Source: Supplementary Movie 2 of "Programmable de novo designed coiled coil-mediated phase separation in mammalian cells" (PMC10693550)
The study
The authors build artificial proteins from short designed coiled-coil segments that pair weakly with chosen partners, joined by linkers. They express them in mammalian cells and test how the strength, number and order of the segments and the type of linker affect how the proteins distribute and move in the cell.

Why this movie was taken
It follows one two-protein design over time in live HEK293T cells transfected with 100 ng of each plasmid. Both proteins have six three-heptad segments, modified to favour helix formation, and short flexible glycine-serine linkers. In one the two segment types alternate, and it is tagged with mCitrine (yellow channel); in the other they are clustered, and it is tagged with TagBFP (cyan channel). There is a single panel, a confocal merge of both channels, so colour reflects the relative signal of the two proteins. Frames are 10 s apart; no clock is printed. Red arrows were added by the authors to mark places to watch. Scale bar 10 µm.

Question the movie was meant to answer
Where are the two tagged proteins in the cells, and how do any bright bodies they form behave over time, in shape, position and contact with each other?

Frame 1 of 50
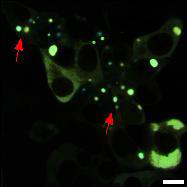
These HEK293T cells make two artificial proteins, each a chain of six short coiled-coil segments joined by flexible glycine-serine linkers. One segment pair holds only weakly, but six per chain let each protein bind several partners at once. Such multivalent networks can separate from the cytosol as a dense phase, and bonds that break and re-form quickly should keep it liquid. The movie tests this: liquid bodies should round up, drift and fuse on contact, whereas gels or solid aggregates should touch without merging.

The proteins have already condensed in many cells, into compact, mostly rounded cytoplasmic bodies from under 1 µm to about 5 µm across. Most bodies carry both mCitrine and TagBFP, suggesting co-assembly, though their balance varies and saturation may hide it in the brightest. Some cells also keep a diffuse, mCitrine-leaning pool that leaves the nucleus dark, so the protein stays largely cytoplasmic. One cell holds a huge mass curved around its nucleus, probably because it expresses more protein and the dense phase is squeezed into the available space. Transient transfection gives each cell a different dose, which could explain this range. The arrows mark neighbouring bodies that are still separate. Roundness hints at surface tension, but one frame cannot establish fluidity.

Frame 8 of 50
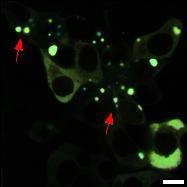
Over these 70 s the condensates persist and mostly jostle in place, with no clear fusion. The upper arrowed pair stays about 4 µm apart, while the lower pair moves closer, its centres going from nearly 4 µm to about 3 µm with a gap still between them. Micron-sized bodies probably move so little because the crowded cytoplasm and cytoskeleton cage them, with Brownian motion and cell movements giving small nudges. Without contact, the pairs have not yet tested whether the dense phase can merge.

The large mass gives a tentative hint of deformability: its jagged edge facing the nucleus becomes a smoother crescent. Surface tension could do this, but the nucleus pressing on it or a slight focal shift could too. The body at the tip of the upper right cell also changes outline, looking briefly two-lobed, which may be two touching bodies. A few small bodies dim, more likely by leaving the confocal plane than by dissolving.

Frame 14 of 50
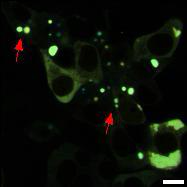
The condensates are still caged and jostling, and none visibly fuses in this minute. The upper arrowed pair closes slightly, its centres going from about 4 to 3.5 µm, so their edges nearly meet while both bodies keep their own outline and mCitrine/TagBFP balance. The lower pair stays near 2.5–3 µm apart; its smaller partner brightens as the larger one dims. A third pair, just above it, also draws closer. Nearby small bodies fade while others brighten, which fits bobbing through the thin confocal plane better than growth or dissolution.

The dense phase in the heavily loaded cell does not settle into a smooth shape: its edge facing the nucleus is notched again, so the smoothing I tentatively linked to surface tension was probably not lasting relaxation. The body at the tip of the upper right cell also becomes a notched V. Membranes or organelles may indent these masses, or they may be viscous or gel-like; focal shift remains possible.

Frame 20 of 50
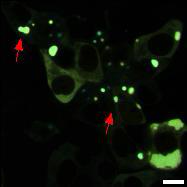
The condensates now begin to coalesce, the first direct evidence that their dense phase can flow. The lower arrowed pair joins first: about 30 s into the interval a bridge links the two bodies, and over the next 30 s the smaller one is drawn in, leaving a single oval about 3.3 µm long. The larger upper pair touches some 10 s later and is still a two-lobed body, about 6 µm long, with a broad neck. Surface tension probably drives this, as weak coiled-coil pairs release and find new partners across the joined interface. Larger drops take longer to relax, and tens of seconds at this size suggests a viscous liquid. The mCitrine-rich upper lobe also gains TagBFP signal after contact, so the two lobes nearly match in balance; the proteins probably mix through the neck, though colour blurring in the compressed merge could contribute.

The notched body in the upper right cell loses its notch as one arm fades, but lengthens rather than rounds, to about 4.9 by 3.1 µm. It slides roughly 1.5 µm from the cell tip into the strip of cytoplasm beside the nucleus, so it deforms without cracking, probably moulded by nucleus and membrane. The huge mass fills part of its hollow yet stays notched, and the pair above the lower arrow remains separate, so proximity alone does not produce fusion.

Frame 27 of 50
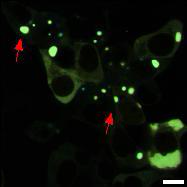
The upper arrowed pair loses its two-lobed shape, with the joined dense phase pulling itself toward one compact drop. The body was about 6 µm long; over roughly a minute its waist fills in and it shortens to about 4.7 by 3.8 µm, still oval. Surface tension probably drives this by minimising interface, which requires the coiled-coil network to rearrange throughout the drop. Such slow relaxation supports a viscous liquid rather than a rigid aggregate. Its mCitrine/TagBFP balance is now even from end to end, which fits mixing of the two original bodies, though the compressed, bright merge prevents a firm claim.

The lower fused body stays oval, perhaps held by its surroundings or not yet relaxed. The pair just above it remains about 3.5 µm apart. The huge mass now has a shallower hollow than early on, but a sharp notch against the nucleus persists, so fluidity or confinement may differ between cells.

In the mCitrine-leaning cell, the bright cap beneath the nucleus thins back by about half a micrometre to the crescent it formed early in the movie. The nucleus probably rocks against a yielding cytoplasm, although a focal shift could contribute.

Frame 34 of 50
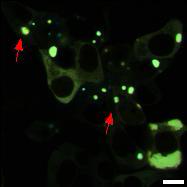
The upper fused drop finishes rounding: within 50 s its dense phase shortens from about 4.7 by 3.8 µm to about 3.9 by 3.6 µm. That is the size expected if the two original drops pooled their whole volume, so most of the shrinkage is coalescence, not loss. From first touch, elongation decays with a time constant of roughly 70 s, slow for drops this small and expected of a very viscous or viscoelastic network. In the last 20 s the drop dims, lengthens slightly and becomes patchy and mCitrine-leaning. It is probably moving out of the confocal plane, since dissolution would probably not be confined to one body; a focal offset between the channels could mimic uneven mixing.

The lower body develops a shallow waist and again looks like two touching lobes, so my earlier reading of complete coalescence was too strong. Its dense phase may be too viscous to finish merging, or the drop may have turned to expose a neck or brought a second body into view.

The pair just above stays about 3.5 µm apart, probably still caged. The huge mass keeps its jagged edge, yet in the same cell a patchy clump on the far side of the nucleus now has a smoother outline, perhaps by merging of its fragments or a focal change.

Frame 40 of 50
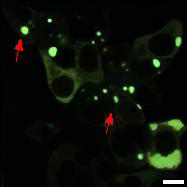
The fused upper drop is compact again: its dense phase is a nearly round, evenly bright body about 4.2 by 3.7 µm, with both markers together again. Its return supports focus as the cause of the earlier dimming and patchiness, rather than dissolution or lasting demixing of the two proteins, though it is again bright enough to hide fine unevenness.

The lower fused body is not relaxing the same way. Its waist comes and goes while it tilts, and it becomes slightly longer and thinner, about 3.4 by 2 µm. A smaller liquid drop should round up sooner, so this one is probably squeezed by its surroundings, more viscous, or only partly joined. The pair above it moves closer, to about 3.1 µm, and its gap briefly fills before reopening.

The oblong body in the upper right cell slides about another 1.5 µm along the cell edge and now lies flattened beside the nucleus, the longest journey of any large body here. Cytoplasmic flow or cytoskeletal pushing could drive it; the nucleus itself barely moves. At another cell's margin, the rod seen from the start brightens again along the edge, probably a condensate flattened between membrane and cell interior and returning to focus. The huge mass keeps its jagged edge against the nucleus.

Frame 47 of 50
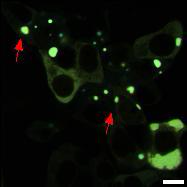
The third pair of condensates, just above the lower arrowed body, comes together, but whether it fuses is unclear. The smaller drop dims as it closes the gap and is almost gone after 40 s; a shoulder then appears on the larger one and stays for the last 20 s or more. Coiled-coil segments could now bind across a shared interface, and the shoulder could be the partner being absorbed. However, the remaining body is no larger than the bigger drop was alone, about 3.5 by 3.1 µm, and the pair's combined signal falls by roughly a quarter. The smaller drop may equally have slid above or below its neighbour, out of the confocal plane.

The lower arrowed body stays about 3.4 µm long for most of the interval, then shortens to 2.9 µm and loses its waist in the last 20 s. It does not widen as it shortens and its signal drops, so tilting or leaving focus explains this better than merging. The upper arrowed drop remains single and compact.

Below the compact body of the upper right region, a sub-micrometre dot brightens to a clear spot, probably rising into focus. In the heavily loaded cell, the mass's nucleus-facing edge becomes a shallower notch. Similar smoothing reversed earlier, so fluid relaxation there remains unproven.

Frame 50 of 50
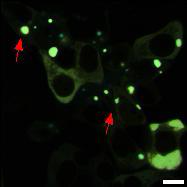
The attempted fusions in these cells end at different stages. The drop from the upper arrowed pair stays single and becomes slightly rounder, about 4 µm across, as expected if surface tension holds a fluid coiled-coil network together. At the third pair, above the lower arrow, only one body remains, with a shoulder that becomes less distinct over these 30 s. It is still about as large as the bigger drop was alone, so slow absorption and a partner lost from the confocal plane remain equally possible.

The lower arrowed body does not round up: within 10 s its smooth oval tilts and turns irregular, and it ends notched, smaller in section and just under 3 µm long. It may be turning or partly out of focus, pushed by neighbouring structures, or too viscous to relax.

The huge mass has a smoother outline but keeps a notch against the nucleus, probably through confinement. Overall, the movie supports a viscous, liquid-like dense phase in some bodies, with fluidity elsewhere unresolved.

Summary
Each protein carries six weak coiled-coil segments, so it can bind several partners at once. The resulting networks probably separate from the cytosol as a dense phase, with bonds that break and re-form. Condensates were already present in many HEK293T cells at 0 s. For over two minutes they mostly jostled in place, probably caged by crowded cytoplasm; in another synthetic system, crowding slows droplets and hinders their coalescence (PMC10541124). The lower arrowed pair bridged at about 160 s and the upper pair at about 170 s. The upper pair became one nearly round drop of about 3.9 µm by 310 s, the size expected if both volumes pooled, with elongation decaying over roughly 70 s. This fits surface tension acting on a very viscous or viscoelastic fluid. The lower body stayed irregular, and its waist came and went to the end (490 s). A third pair met around 430 s, but its smaller drop faded and the remaining body did not grow, so fusion there is unproven. One oblong body slid more than 5 µm along its cell's edge. The heavily loaded cell's mass partly filled its hollow but stayed notched against its nucleus. Several bodies dimmed and returned, most likely by moving through the focal plane.

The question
The movie answers this partly. Both proteins gather in cytoplasmic bodies, mostly together, while some cells keep a diffuse, mCitrine-leaning pool with dark nuclei (frames 1 and 50). Most bodies move 2 µm or less, persist, and can merge. The upper arrowed pair shows this best: separate at frames 1 and 14, two-lobed at 20, oval at 27, nearly round at 32, and still one body at 50. The lower pair bridges (frames 14 to 20) without rounding, and the third pair (40 to 50) shows contact or overlap only. Liquid-like behaviour is therefore supported for some bodies, but not for the huge mass. Fusion speed alone cannot give viscosity, because condensates can be viscoelastic (PMC8514506). One optical plane and a bright, compressed merge leave overlap, mixing and internal mobility unresolved.

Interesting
First, neighbouring condensates differ in mCitrine/TagBFP balance, including the upper arrowed pair before fusion, and that pair's difference largely disappears soon after contact. The network may tolerate variable stoichiometry, with proteins passing through a shared neck far faster than between separate bodies. I am moderately sure of the evening-out, but not its cause, since colour blurring could help. Unsaturated separate channels and photobleaching one marker in one body would test exchange.

Second, the cell with the brightest diffuse mCitrine-leaning pool shows few, if any, bodies of its own in this plane. Too little of the TagBFP partner could prevent network growth. This is a guess, because bodies may lie elsewhere. Z-stacks with calibrated intensities across many cells could map the phase boundary against dose and ratio.

Third, several condensates stay non-round while the upper drop relaxes in about two minutes: the huge mass, the rod at a cell margin, and the oblong body that slid beside a nucleus. They may be more gel-like, or moulded by nucleus and membranes. I am confident of the shapes, but not their cause. Photobleaching recovery would compare their mobility with that of small drops, and membrane and organelle markers would reveal confinement.

